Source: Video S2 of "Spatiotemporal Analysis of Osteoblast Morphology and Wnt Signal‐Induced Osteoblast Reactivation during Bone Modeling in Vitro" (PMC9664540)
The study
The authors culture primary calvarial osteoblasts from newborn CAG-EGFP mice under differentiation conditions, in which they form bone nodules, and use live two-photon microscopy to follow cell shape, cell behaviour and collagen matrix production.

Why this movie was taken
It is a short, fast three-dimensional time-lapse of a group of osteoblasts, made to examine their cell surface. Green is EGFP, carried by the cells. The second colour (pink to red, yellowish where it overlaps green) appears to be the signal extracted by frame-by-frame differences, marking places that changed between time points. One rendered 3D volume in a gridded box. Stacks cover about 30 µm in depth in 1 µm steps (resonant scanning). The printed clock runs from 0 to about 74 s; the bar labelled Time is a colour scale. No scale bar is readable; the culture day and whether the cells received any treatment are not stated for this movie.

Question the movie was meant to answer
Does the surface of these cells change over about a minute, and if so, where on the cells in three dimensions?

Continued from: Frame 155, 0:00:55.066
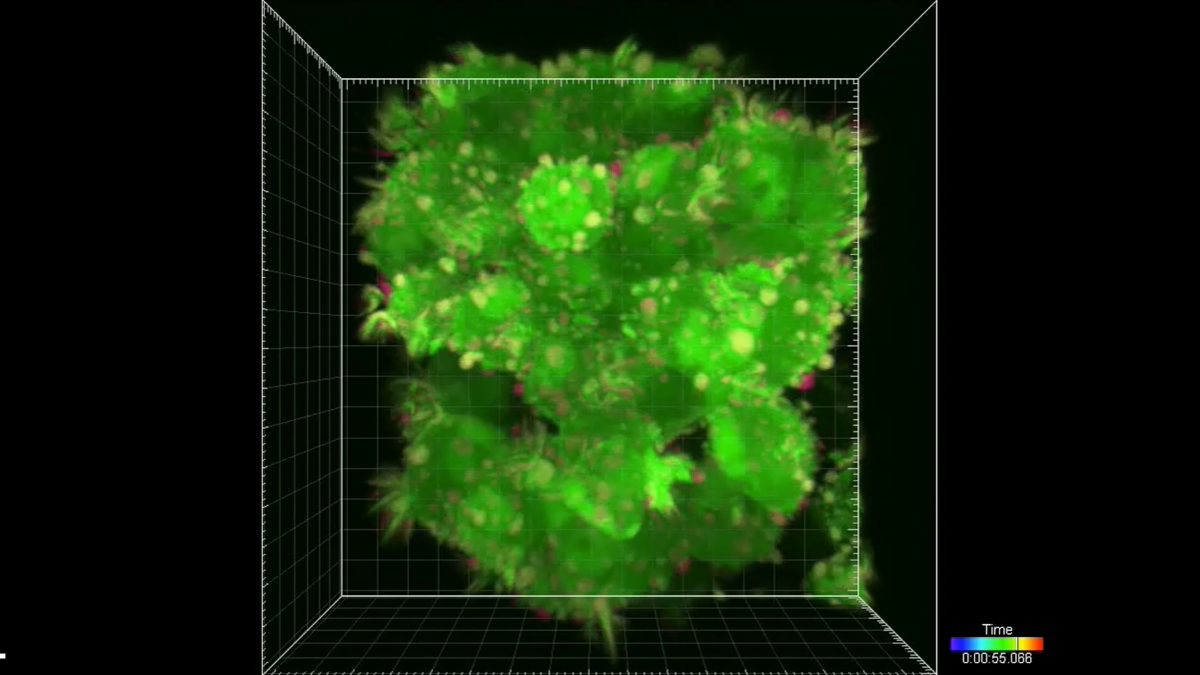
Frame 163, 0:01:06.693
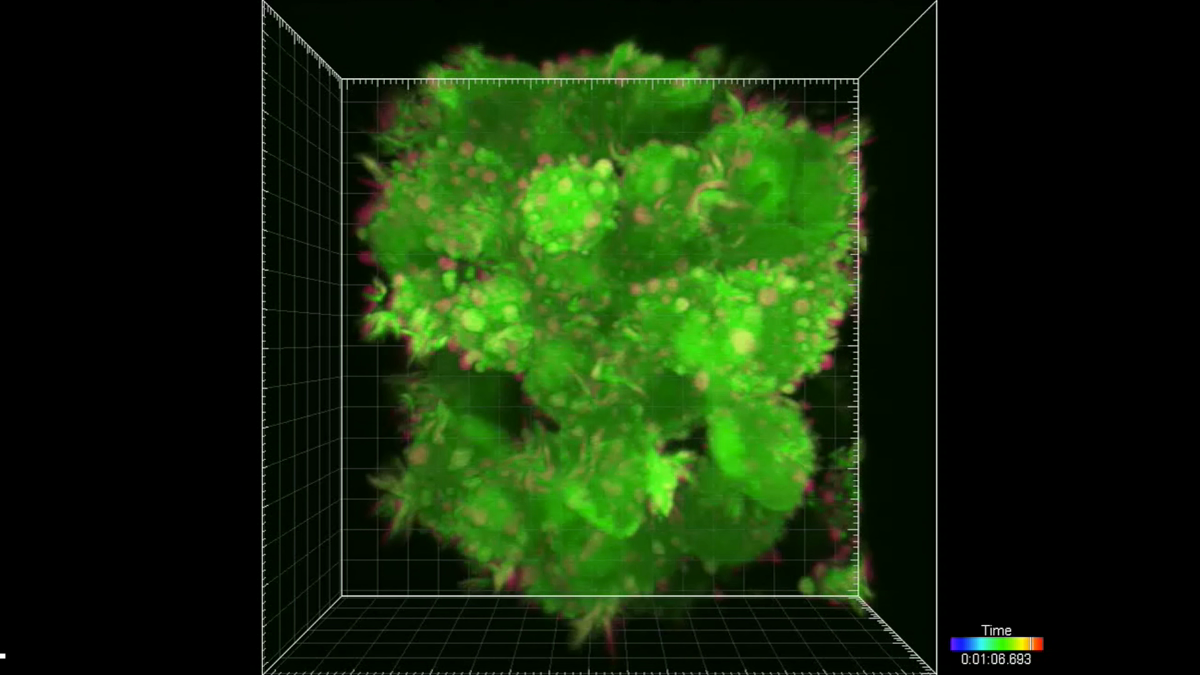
The osteoblasts complete another round of remodelling, with retraction now prominent along their free edges. The display holds to 64.8 seconds and has switched by 66.7. EGFP-filled knobs at the rounded cell's upper rim, the edge of the cell below and to its side, and the large bright cell's outer edge give way to bare change marks close to where they stood. Such marks fringe opposite sides of the group, which a simple sideways drift would not produce, and the area covered by the group falls by about 2 to 3 percent, so many thin processes have withdrawn.

New growth continues: bright domes appear on the cell below and beside the rounded cell, probably blebs, and the neighbouring surface's branched fold bends into long, curved ridges with a bare arc alongside, probably through actin turnover. The large bright cell's dome has sunk back to its surroundings; the mark left in its place records that loss, so it too was present in only one volume. The rounded cell loses its large lower knob and has finer bumps, while its diameter stays similar.

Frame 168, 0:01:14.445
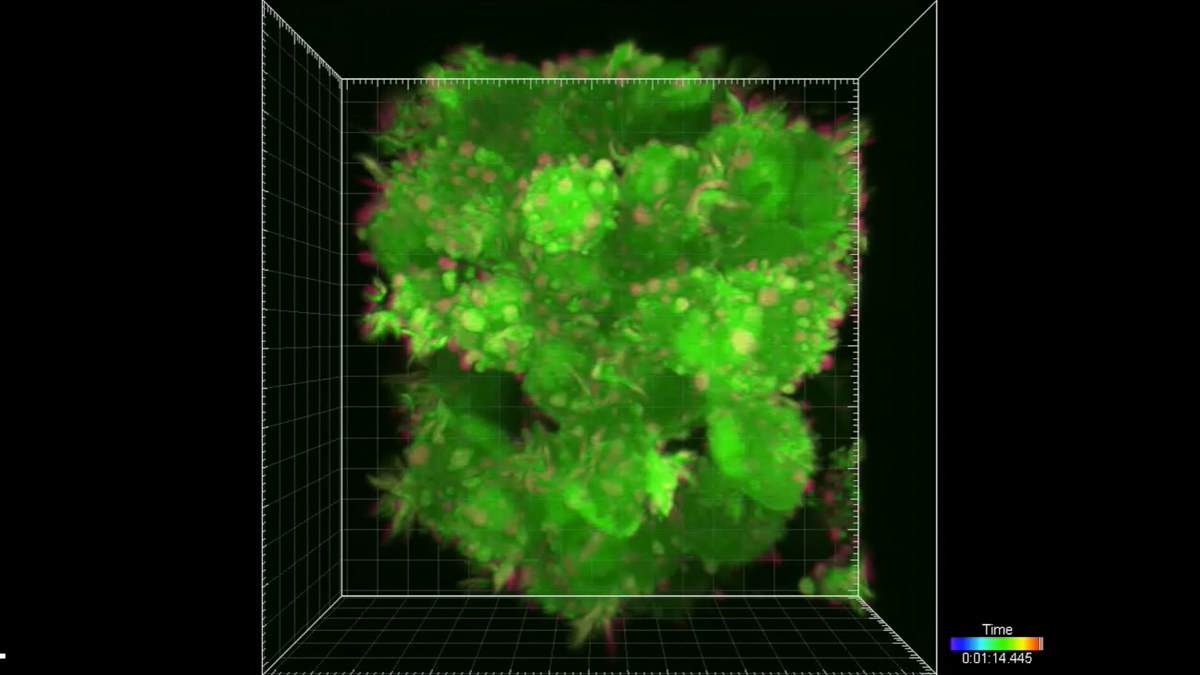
The osteoblasts show no new surface change from 66.7 to 74.4 seconds: the rounded cell's bumps, the neighbouring surface's curved ridges and every change mark, including the one left by the large bright cell's dome, stay in place. This is still one volume held on display, so it does not mean the membranes have settled.

Across the series, remodelling recurs at free margins, along gaps and over the faces turned toward the viewer, while cell bodies keep their places and the rounded cell its diameter. Actin-driven fingers and folds plus short-lived blebs remain the likeliest mix, though neither actin nor pressure was measured. With one viewpoint, activity on the matrix-facing side is untested.

The edge retraction looks real. A loss of EGFP brightness could also leave bare marks around the whole group, but the brightness inside the cell bodies changes by less than about one percent between the last two volumes, too little to empty these sites.

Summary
These osteoblasts keep their bodies in place, to within about a tenth of the rounded cell's diameter, while rebuilding their surfaces within about a minute. EGFP fills the cytoplasm and so reports shape. The movie shows the same seven volumes, over roughly 74 seconds, as EGFP, as the change signal, then as both together, with each volume held for about 10.6 seconds.

By 13.2 seconds, a large knob beside the rounded cell had disappeared and pointed edge projections had become curved fingers. Between 23.7 and 63 seconds, a fold on the neighbouring surface looped, fanned out, shrank to a short ridge, then branched. The rounded cell's rim went from scalloped to knobbed to a crown of blunt projections, at nearly constant diameter. Most new knobs were short-lived: of several hundred sites that gained cytoplasm in one volume, just over half had lost at least three quarters of that gain by the next.

Actin turnover probably drives the fingers and folds, and many knobs are probably pressure-driven blebs, but neither was measured. Speeds within each interval cannot be read here; a single-plane movie from the same study, with frames under a second apart, shows such surfaces changing continuously and losing most of their resemblance in about ten seconds. The backward playback is not reversal by the cells.

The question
Yes, the surface changes within a minute; the movie answers this clearly. EGFP alone shows it between 0 and 66 seconds. The change-only view at 42.5 seconds spreads it across the group, as spots, arcs and streaks, while several broad cell-body areas stay dark. The overlay at 20.2 and 74.4 seconds places it on knobs and folds of the viewer-facing surfaces, at free margins and along gaps.

Gain and loss can be told apart by setting the views together. Each change pattern after the first matches the difference between its volume and the one before, with growth and retraction both marked. Marks without EGFP lie where cytoplasm stood in the previous volume, so they are retractions; cell-body brightness is too steady for dimming to explain them. On thick, bright cells, a mark over EGFP can be either. The first pattern refers to a volume not shown.

The three-dimensional location is answered only partly. A single viewpoint merges depths, so the matrix-facing side and buried contacts remain untested.

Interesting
1. The rounded cell renews knobs around its rim and across its face while its diameter barely changes. It could be preparing to divide, detaching, dying or stressed by the laser. I am confident of the turnover but not of the state. DNA and death markers, longer imaging and lower laser power would test this.

2. The neighbouring surface repeatedly forms ridges, crescents and fans in one patch. This could be a lasting site of actin ruffling, perhaps linked to fluid uptake or sensing; dynamic sheet-like ruffles are known from the upper surface of osteoblast-like cells (PMC7961864). I am fairly confident that activity recurs, but not of its function. An F-actin reporter, Arp2/3 inhibition and a fluid-phase dye would test it.

3. Many knobs, including the largest beside the rounded cell and the large dome on the bright cell, appear in only one volume, so they last less than about 21 seconds, and new ones rise close to old sites. In other cells blebs expand for 10 to 30 seconds and take one to two minutes to retract (PMC4632591), so these are either unusually fast blebs or another kind of protrusion. I am confident of the short lifetime, less of blebbing. Faster volumes with membrane and cortex markers, plus myosin inhibition, could decide.

